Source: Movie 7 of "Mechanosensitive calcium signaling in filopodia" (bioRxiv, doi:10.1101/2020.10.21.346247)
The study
The authors use optical tweezers to pull on single filopodia (thin, actin-rich membrane projections) of cultured human cells, and test whether and how pulling affects calcium inside them.

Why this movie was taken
It belongs to the tests of whether calcium outside the cell matters. The cell is a HEK-293 Piezo 1 knockout cell in calcium-free medium with 5 mM EGTA, which binds calcium. It expresses mApple-myosin X, which induces filopodia and usually clusters at their tips (red), and the calcium sensor GCaMP6f (green, brighter when calcium rises). An optically trapped bead coated with concanavalin A is attached to the tip of one filopodium; in this setup the force is made by moving the stage, with the cell, away from the trap at about 5 nm/s. Left panel: bright field, green and red combined. Right panel: green only. The printed clock runs from 0 to 282 s; recorded at 2 frames per s, but this file has 114 frames, so about 2.5 s apart on average. No scale bar is seen in the frames supplied.

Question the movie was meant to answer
What, if anything, happens to the calcium sensor signal along the pulled filopodium and in the rest of the cell under these conditions?

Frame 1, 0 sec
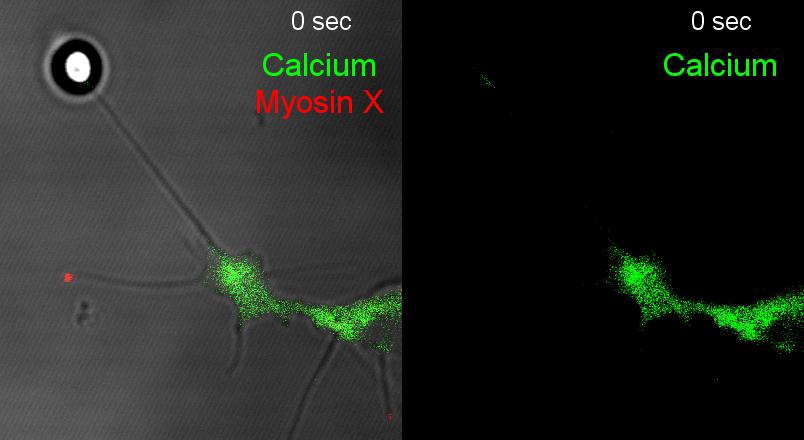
A HEK-293 cell is holding a bead at the tip of one filopodium, a membrane tube that in general is filled with parallel actin, polymerising at the tip and drawn back toward the cell body. Concanavalin A grips sugars on surface glycoproteins, so moving the stage away from the trap will load the membrane and, through whatever links exist, the actin core. Normally cytosolic calcium is kept near 100 nM by pumps in the plasma membrane and ER, against a far higher level outside; opening a channel would let calcium in. Here EGTA has removed that inward drive and Piezo1 is absent, so a rise during pulling would point to internal stores, or to residual calcium outside, rather than ordinary influx.

At the start, the filopodium is already straight between bead and cell, consistent with some tension, whereas a neighbour curves gently. GCaMP6f glows in the thicker cell process and is almost undetectable along the pulled shaft, apart from faint specks by the bead. The uneven glow probably reflects cytoplasmic thickness and sensor amount as much as calcium, so only changes over time will be informative. Myosin X clusters at the tips of two unpulled filopodia, but no cluster is evident at the bead.

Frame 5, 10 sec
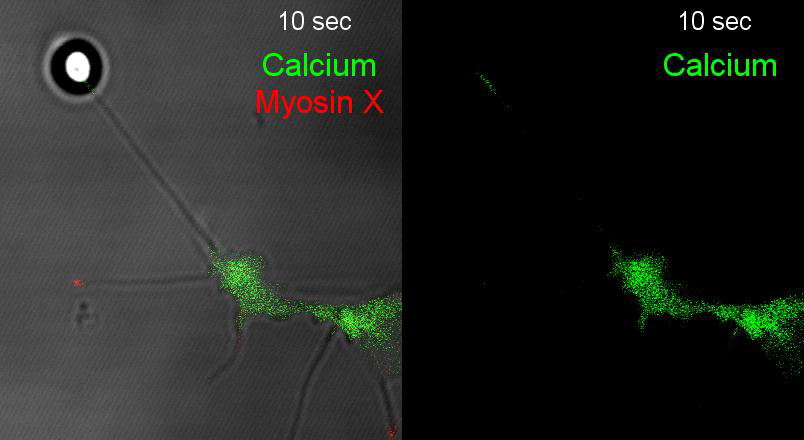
The cell shows no clear calcium rise in the first 10 s, and little load has been added: at the stated 5 nm/s, the stage moves only about 50 nm. The pulled filopodium stays straight and attached. GCaMP6f stays nearly undetectable along most of its shaft, although the specks beside the bead lengthen into a short, faint line. That could be a small local calcium rise, but also sensor-containing cytoplasm coming into focus, so it needs to persist or spread.

The cell process changes shape instead. Its dim margin fans out where GCaMP6f had shown only a small patch, while the brightest regions hold steady or fade slightly, which suggests a thin sheet spreading or shifting into focus more than calcium release. One unpulled filopodium straightens and its myosin X tip draws slightly toward the cell, while another swings sideways. This is probably ordinary actin-driven motility, which evidently continues despite the EGTA outside.

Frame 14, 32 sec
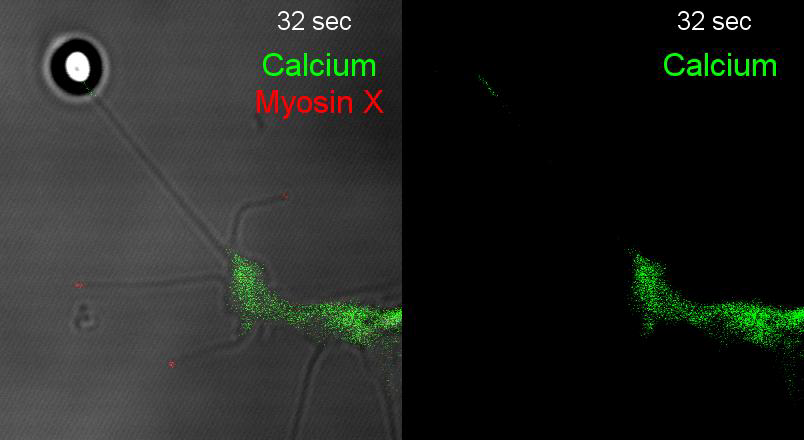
The cell margin is pulling back from the bead without a visible calcium rise. The lobe at the base of the pulled filopodium narrows from a broad patch into a slim wedge, while the neck behind it fills, so cytoplasm has probably flowed rearward, perhaps by actomyosin contraction. GCaMP6f dims slightly in the lobe, as thinning would predict. The debris and the tip of the left-pointing filopodium barely move, so this is mostly retraction rather than stage motion (about 110 nm expected). As the bead stays held, the pulled filopodium's visible shaft lengthens a little and remains straight.

The faint line beside the bead persists but neither brightens clearly nor spreads, favouring a constant pool of sensor over a growing calcium signal.

Unpulled filopodia keep moving: one swings outward with myosin X now at its visible tip, and another appears beside the pulled one, its myosin X tip showing later. It could be growing, or bending into focus.

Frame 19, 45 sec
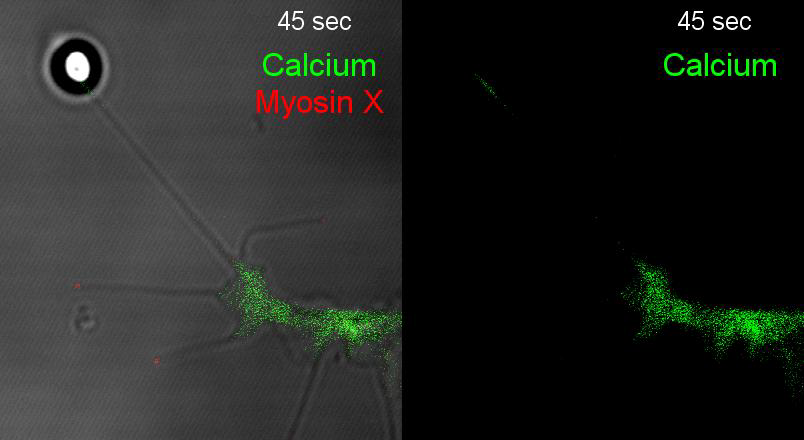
The cell is still remodelling its edge rather than raising calcium. Its front lobe recedes a little further from the bead and becomes star-shaped, drawn into points where filopodia join it, while cytoplasm fills the adjoining neck. Along the underside of the process, a smooth margin becomes scalloped, with small spikes. Probably cortical contraction pulls the edge inward between filopodial roots that resist, though small new protrusions could give the same outline. GCaMP6f follows this redistribution without a sustained, cell-wide brightening.

Two unpulled filopodia appear to lengthen: the one beside the pulled shaft progressively reaches outward with faint myosin X at its tip, and the lower one advances more modestly. Actin polymerisation would explain this, but bending into focus remains possible. The left-pointing tip stays almost fixed.

The pulled filopodium stays straight and attached. Its faint line near the bead flickers without clearly growing, and isolated specks near the root at 45 s do not form a travelling signal.

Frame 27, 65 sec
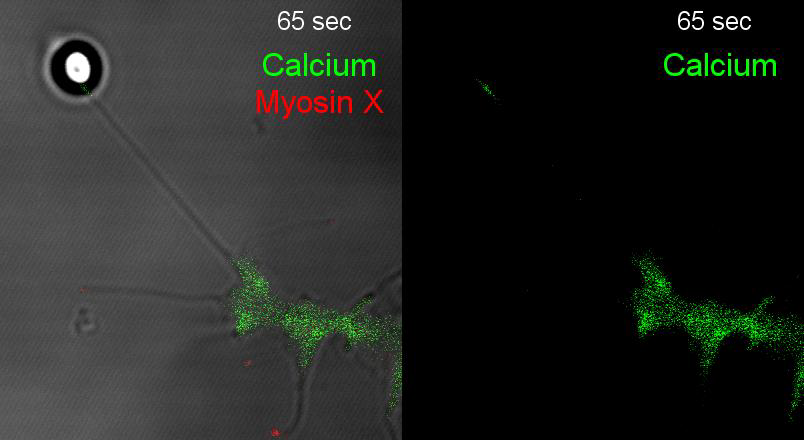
The pulled filopodium has begun to drag its bead out of the trap, so it now carries rising tension. The bead held still while the stage took up the first few tens of seconds of travel, then from about 55 s it starts to follow the cell, so far by only some 20 nm. No calcium rise accompanies this: the GCaMP6f line beside the bead persists, flickering in length, without spreading along the shaft.

The cell meanwhile redistributes cytoplasm. GCaMP6f's brightest patch in the process, still clear at 55 s, disperses by 65 s as nearby cytoplasm gathers into a tapering spike on the underside, which fills until it meets the root of a downward filopodium. The process as a whole is dimmest at about 55 s, roughly 40% below its starting signal. Its diffuse mApple-myosin X has faded in step, so thinning or a shift of focus explains this better than falling calcium. A small side branch also appears on the upper margin by 65 s.

The front lobe has largely stopped receding, although its left-hand points draw in to leave a blunter edge. Myosin X becomes bright at the downward filopodium's tip by 62 s, perhaps as it bends or shifts into view. The lower-left filopodium fades, so retraction cannot be separated from defocus.

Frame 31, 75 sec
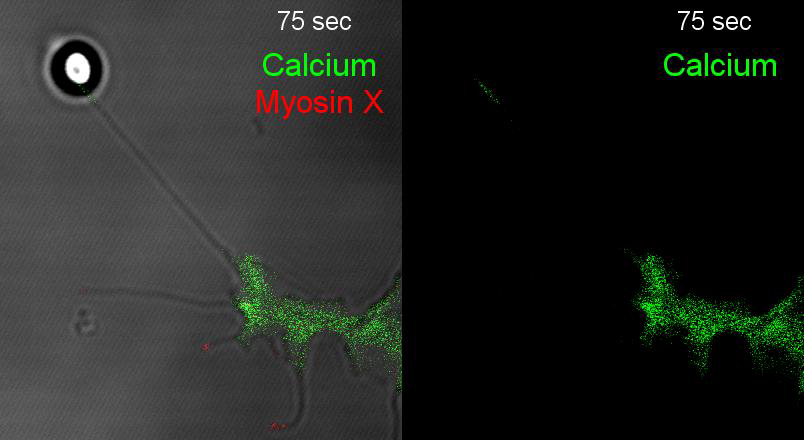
The cell is pushing cytoplasm into its rear edge projections while its front lobe keeps narrowing. The process brightens by about a fifth in GCaMP6f, but its diffuse mApple-myosin X rises almost as much, so more or thicker cytoplasm in the focal plane explains the change better than a general calcium rise. GCaMP6f fills the upper side branch outward within about 5 s, along a projection already visible in bright field. The branch I described at 65 s was therefore probably cytoplasm entering an existing projection, not new growth. By 75 s the sensor also fills the angle between branch and process, as if a thin sheet had spread or thickened there.

Bright patches come and go: one at the root of the underside spike at 67 s, then one at the lobe's left edge from about 70 s. The second sits where the edge is drawing in, so local thickening explains it at least as well as a calcium release.

The lower-left filopodium swings outward, and its shaft returns to view behind a myosin X tip, favouring defocus over retraction earlier. The upper filopodium disappears from its outstretched position, perhaps folding back against the process. The pulled filopodium stays straight and keeps drawing its bead along, by about 50 nm so far; its faint line by the bead still does not spread toward the cell.

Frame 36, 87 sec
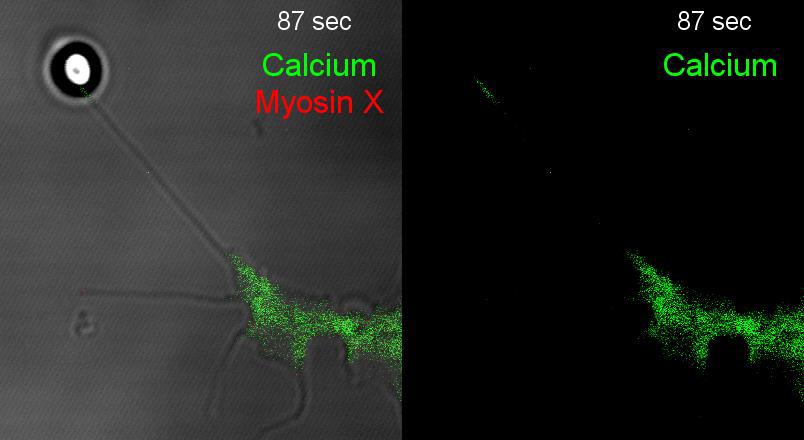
The cell's front lobe is reshaping into a cone in line with the pulled filopodium, as expected if tension becomes focused at its root. Between 75 and 87 s the blunt lobe slants and tapers to a point that runs into the shaft. The stage adds only about 60 nm, so the cell's own cortical contraction and cytoplasmic flow probably do most of this.

Farther back, the upper side branch is lost from the outline by 87 s, while GCaMP6f concentrates in the neck above the arch. Cytoplasm draining from the branch could feed that patch; a small local calcium rise is not excluded, but nothing spreads from it. A dim, concave-edged sheet bridges two underside projections by 85 s, probably thin membrane spreading between filopodial roots.

The lower-left filopodium swings downward and its visible shaft lengthens; its myosin X tip is lost after 80 s, probably leaving focus.

The pulled filopodium keeps its short line by the bead. Isolated specks along the shaft neither persist nor travel, and similar ones appear off the cell, so they look like noise.

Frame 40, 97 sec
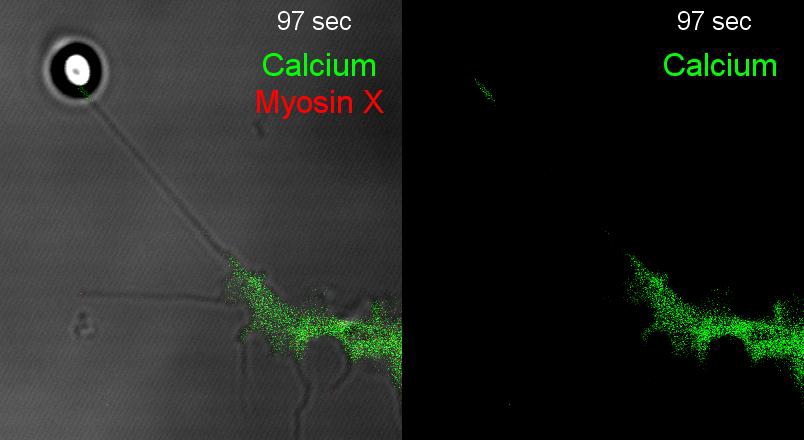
The cell is drawing its front lobe in between the filopodial roots while cytoplasm gathers in the neck behind, still without a calcium wave. The dim sheet on the lobe's underside recedes from about 90 s, leaving a rounded notch by 97 s, as if the cortex contracts between roots that resist. GCaMP6f thins across the lobe as the bright patch above the arch broadens into a band. Such reciprocal change favours moving cytoplasm over calcium release, though a modest local rise in the neck cannot be excluded.

The cone was only transient: by 97 s its flanks are ragged, with dim cytoplasm beside the tip, so tension from the bead is not steadily reshaping the lobe. Farther back, a short upper projection fills from about 92 s.

The lower-left filopodium swings from an outward curve to hang nearly straight, and its neighbour also straightens. The pulled filopodium remains attached and straight; only some 50 nm of stage travel is expected, and its short sensor line by the bead neither grows nor spreads.

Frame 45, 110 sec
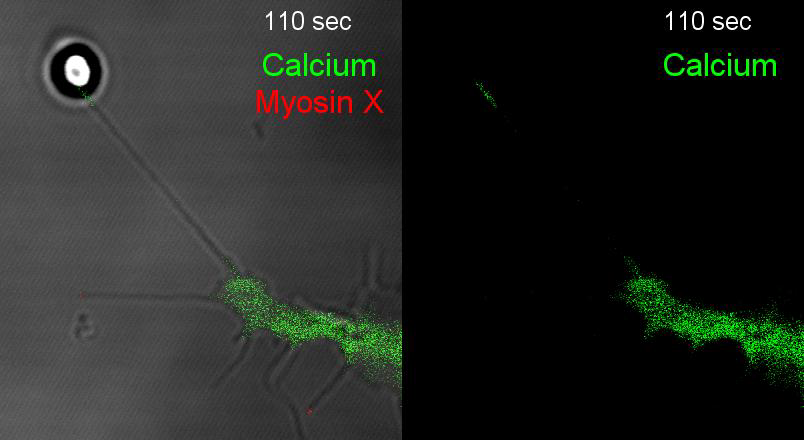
The cell is smoothing its process into a more even band while its front lobe rounds up, with no general calcium rise. The lobe's ragged flanks draw in by 110 s, leaving a blunt head joined to the pulled filopodium by a thin, dim neck of cytoplasm. Cortical contraction could round the lobe this way, while the tethered root keeps its thin extension drawn out. GCaMP6f spreads more evenly through the neck above the arch as the underside spikes shorten, again favouring redistribution over release.

The short upper projection is brightest at about 100-102 s, then empties by 110 s, while a thin, upright filopodium there becomes clear in bright field. Cytoplasm has probably drained from around its base.

Below, the lower-left filopodium swings outward again, and another straightens with myosin X visible at its tip from 100 s, probably coming into focus.

The pulled filopodium stays straight and attached. Its line by the bead dims at 100 s and recovers by 110 s, within its usual flicker, without spreading toward the cell.

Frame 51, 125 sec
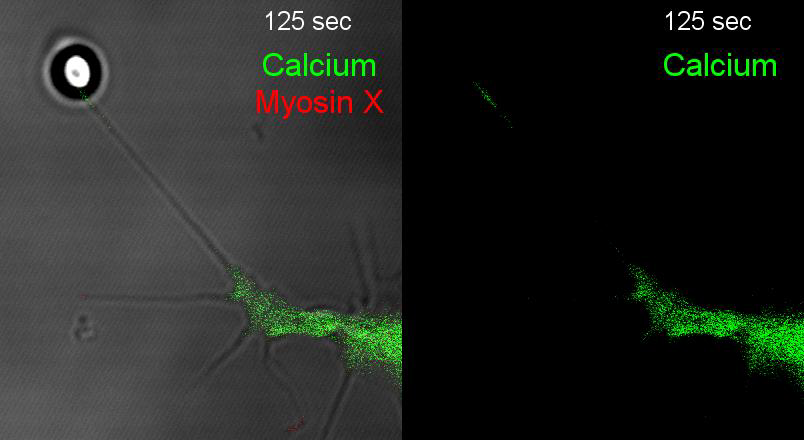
The cell is drawing its front lobe back into a taper along the pulled filopodium, while GCaMP6f brightens in the rear of the process. The blunt head begins narrowing by 117 s; its left corner recedes, and the visible shaft of the left-pointing filopodium lengthens while its tip stays put. Cortical contraction between anchored roots would explain this better than the roughly 75 nm of added stage travel.

The rear brightening starts between 115 and 117 s and lasts to 125 s. Its outline hardly changes, which could suggest a calcium rise, perhaps from internal stores. However, the diffuse mApple-myosin X there rises in proportion (both by roughly 40% since 110 s), although mApple does not sense calcium. That fits cytoplasm arriving and deepening in the focal plane, as the front thins; some spill of sensor light into the mApple channel is possible. The brightening neither begins in the pulled filopodium nor spreads to it.

The pulled shaft stays straight, and its bead has now been drawn some 0.2 µm from where it started, so tension is building. Its line by the bead gains only sparse specks. Myosin X appears briefly at an upright filopodium's tip at 115-117 s, probably crossing focus, while the lower filopodium swings steeply downward.

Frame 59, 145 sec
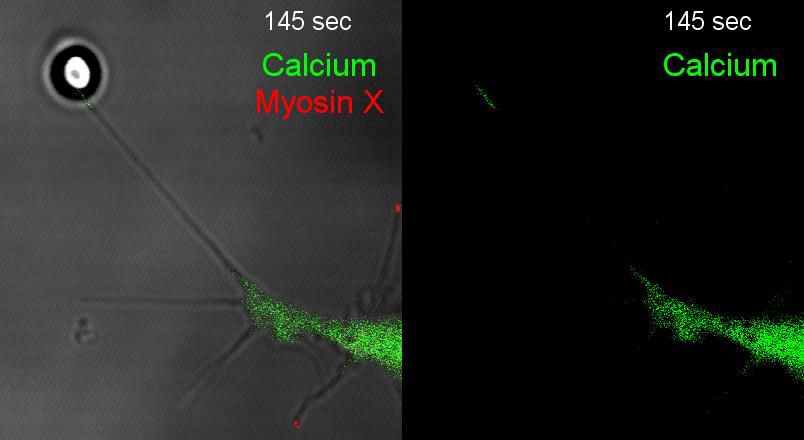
The cell is draining its neck toward the rear while its front lobe sharpens into a point along the pulled filopodium. GCaMP6f first gathers into a small neck patch at about 132-135 s, where bright field also becomes more refractile, suggesting locally thick cytoplasm. That patch is gone by 145 s, leaving a thin, dim neck. Meanwhile the rear stays bright as its underside draws in, and its diffuse mApple-myosin X stays high too, so cytoplasm packed into a more compact mass explains the signal better than calcium from stores.

The tapered root, sharp from 137 s, probably reflects cortical contraction around a held filopodium; the stage adds only about 100 nm. The pulled shaft stays straight and draws its bead slightly further from the trap. Its sensor line beside the bead flickers without spreading.

Myosin X marks an upright filopodium's tip from 137-140 s, probably as it tilts into focus. Below, two shafts converge near one myosin X tip, so I cannot be sure which owns it.

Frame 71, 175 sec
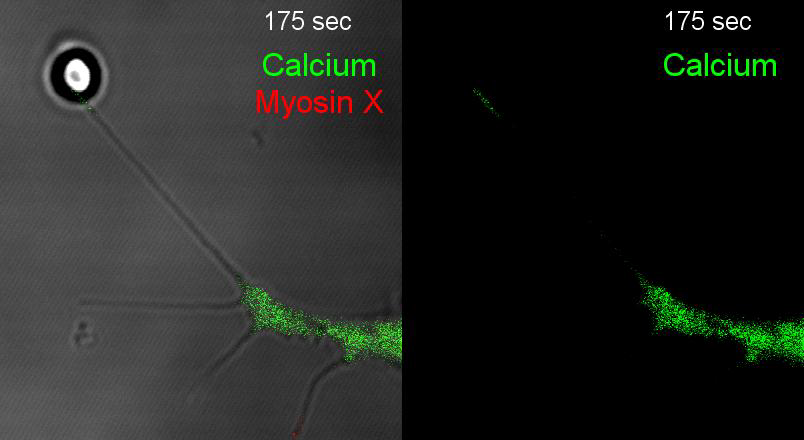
The cell is passing cytoplasm between lobe, neck and rear, still without a sustained calcium rise. GCaMP6f first gathers on the lobe's underside at 150-155 s, then spreads into an elongated band by 160-165 s, before the neck thins again. Meanwhile an underside spike in the rear fills, broadens around 160 s and shrinks to a stub. The rear stays bright until about 170 s, then loses roughly a quarter of its signal by 175 s as it narrows. Diffuse mApple-myosin X falls with GCaMP6f, so cytoplasm is leaving or thinning there; the fall need not mean that calcium is dropping back after a store release.

The pulled filopodium remains straight and attached as its tapered root retracts into a blunter lobe, and its bead has been drawn about 0.3 µm from its starting place. Sparse GCaMP6f specks now repeatedly line up along the shaft near its root, so they may be dilute sensor rather than only the noise I suggested at 87 s. They do not strengthen into a wave, and the line beside the bead stays short.

The upright filopodium loses its myosin X signal after 150 s and then disappears from view, by retraction or defocus. Below, one curved shaft remains clear, its myosin X tip dimmer and farther out.

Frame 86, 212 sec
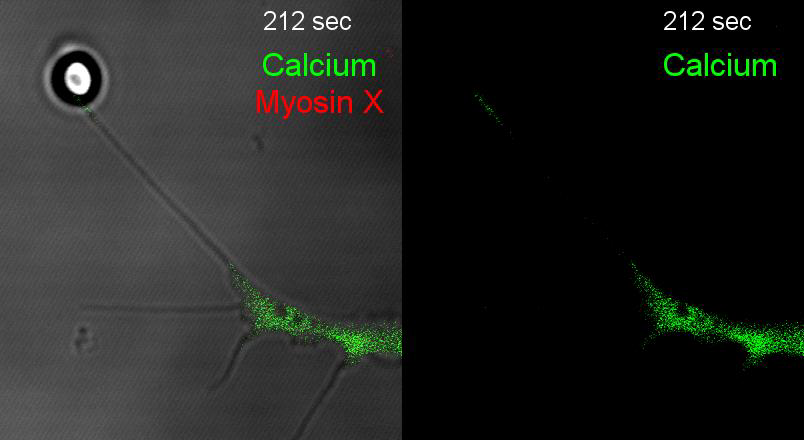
The cell first empties the rear of its process, then lets cytoplasm advance into the root of the pulled filopodium, without a calcium wave. Between 175 and 182 s the rear loses about half its GCaMP6f, leaving the compact patch at the underside filopodium's root, and only partly refills by 195 s. Diffuse mApple-myosin X falls and recovers with it, so cytoplasm probably drains out of this stretch or it shifts out of focus, rather than calcium dropping.

The blunt lobe begins tapering toward the bead by 195 s, and by 212 s GCaMP6f reaches clearly farther along the shaft while dimming across the lobe. Unlike the earlier tapers I put down to contraction, this tip moves toward the bead. Tension may be drawing membrane and cytoplasm out: the bead has now been pulled nearly 0.5 µm from where it started. A thin sheet spreading along the shaft is an alternative.

A small dark body becomes distinct in the neck from about 180-190 s, and a second sensor-poor gap opens beside it from about 200 s; both are probably vesicles or organelles excluding cytoplasm. The line beside the bead and the sparse shaft specks do not build into a signal. The underside filopodium straightens and loses its visible myosin X tip after 180 s, probably leaving view, while the lower-left one curves inward and looks shorter.

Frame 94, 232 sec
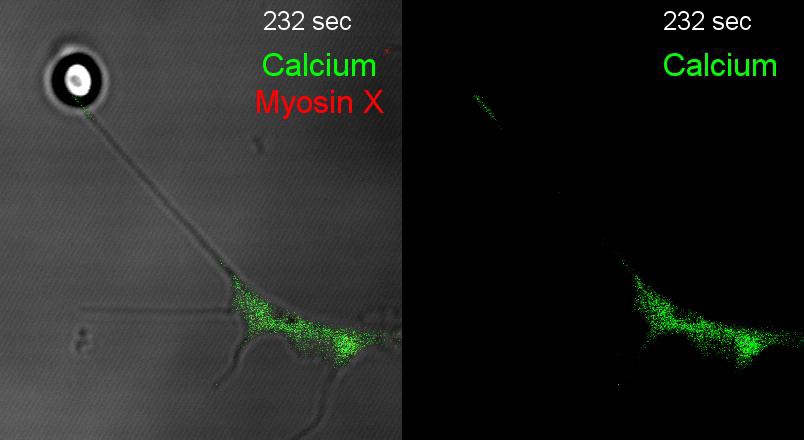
The cell is moving cytoplasm out of the process behind the rear patch and into a thin underside sheet, with no calcium wave. From about 222 s, dim GCaMP6f fills the arch between lobe and rear patch, while the stretch behind the patch narrows and fades by 232 s. This reciprocal change fits flow or sheet spreading better than store release. The patch itself stays compact at the underside filopodium's root.

The sensor-poor gap becomes a rounded hole at 215 s and fills in by about 222 s, but the small dark body in the neck stays visible throughout. A vesicle or organelle lodged in the thin neck, with sensor-rich cytoplasm passing around it, is plausible.

The pulled filopodium stays straight and attached. Debris on the surface stops moving at about 230 s, so the pull has ended, with the bead held roughly 0.5 µm from its starting place. The cytoplasm-filled root stops advancing, so the push at 212 s was not sustained, and the line by the bead only flickers: no calcium rise appears even at the greatest bead displacement so far.

The underside filopodium bends into a curve, while the lower-left one straightens somewhat; neither shows a myosin X tip.

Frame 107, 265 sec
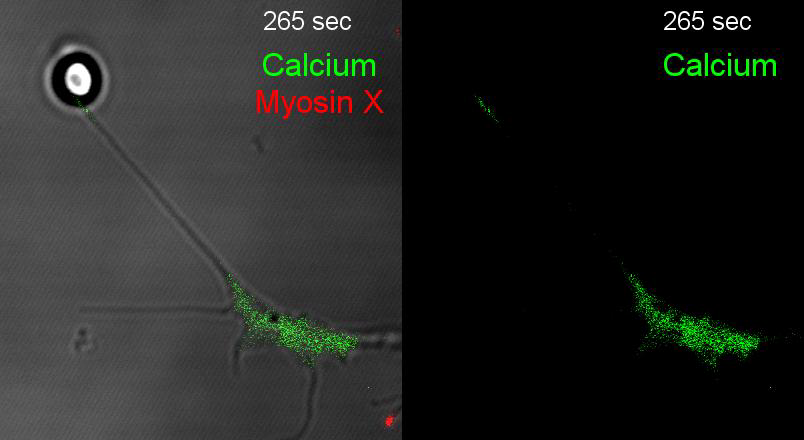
The cell is gathering its cytoplasm into the segment between lobe and rear, still without a calcium wave. GCaMP6f's compact rear patch loosens from about 242 s, and the arch fills into a broad band by 250 s. Meanwhile the front lobe thins to a narrow taper, and the process behind retains almost no sensor, though bright field still shows a slender connection there. Brightening in the middle while both ends dim favours cytoplasmic flow, probably driven by cortical contraction, over store release. The sensor does now lose less than diffuse mApple-myosin X, so bleaching of mApple or a small calcium rise remains possible. The underside filopodium's root shifts toward the lobe, consistent with contraction.

The dark, round body in the neck stands out more sharply as the neck thins, still fitting a vesicle or organelle lodged there.

The pulled filopodium is now held at constant stretch: the stage has stopped, and the bead stays displaced by about 0.5 µm, creeping back only slightly. It remains straight, so tension is kept, yet its line by the bead and the sparse root specks do not spread. The lower-left filopodium hangs straighter and looks shorter. A faint myosin X tip drifts through the space below the process from about 237 to 255 s, and a much brighter one comes into view from 250 s, probably by sweeping in.

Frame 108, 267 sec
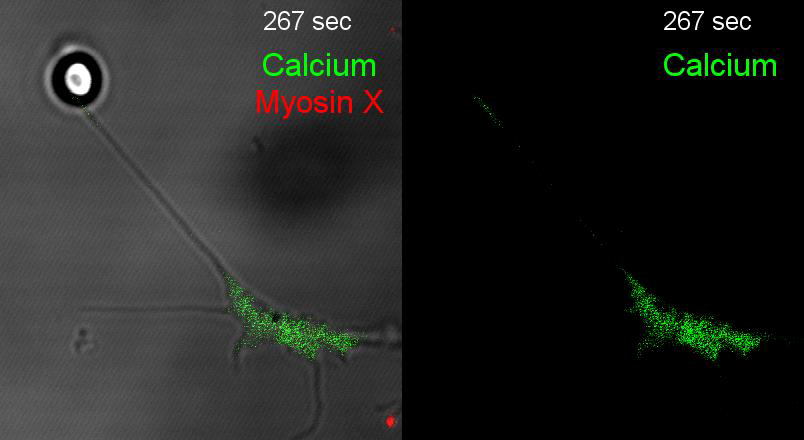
The cell barely changes over these 2.5 s, and there is no calcium rise in the pulled filopodium or the process. GCaMP6f stays concentrated in the middle segment, a little denser at its centre, while its short extension into the underside filopodium's root draws in slightly. Cytoplasm settling back from that root would explain both, though the shift is close to frame-to-frame flicker. The dark body in the neck stays in place, as expected of a vesicle or organelle held there.

The pulled filopodium remains straight and attached, held at fixed stretch with its bead still displaced, since the stage is no longer moving. Its sensor line by the bead is fainter, and the sparse specks along the shaft do not join into a signal, so they fit dilute sensor or noise better than calcium entry. The broad shadow now beside the process is probably something drifting out of focus, not a cellular response.

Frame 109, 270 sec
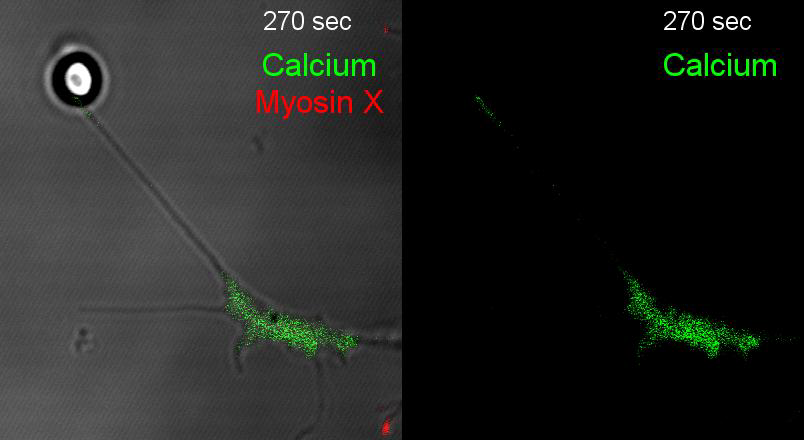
The cell is essentially holding steady over these 2.5 s, and neither the process nor the pulled filopodium shows a calcium rise. GCaMP6f evens out slightly across the middle segment: its dense centre extends a little toward the lobe, while a shallow notch begins to set off the small clump at the rear end. Cytoplasm shifting forward as the cortex pinches there could do this, but the change is close to frame-to-frame flicker. The dark body stays in the neck, which still fits a lodged vesicle or organelle.

The pulled filopodium remains straight and attached at its held stretch, with the stage at rest. Its sensor line by the bead is unchanged within noise, and nothing builds along the shaft toward either end. The lower myosin X tip looks more elongated, probably from the filopodium's sideways motion. The broad shadow beside the process has gone, supporting its reading as drifting material.

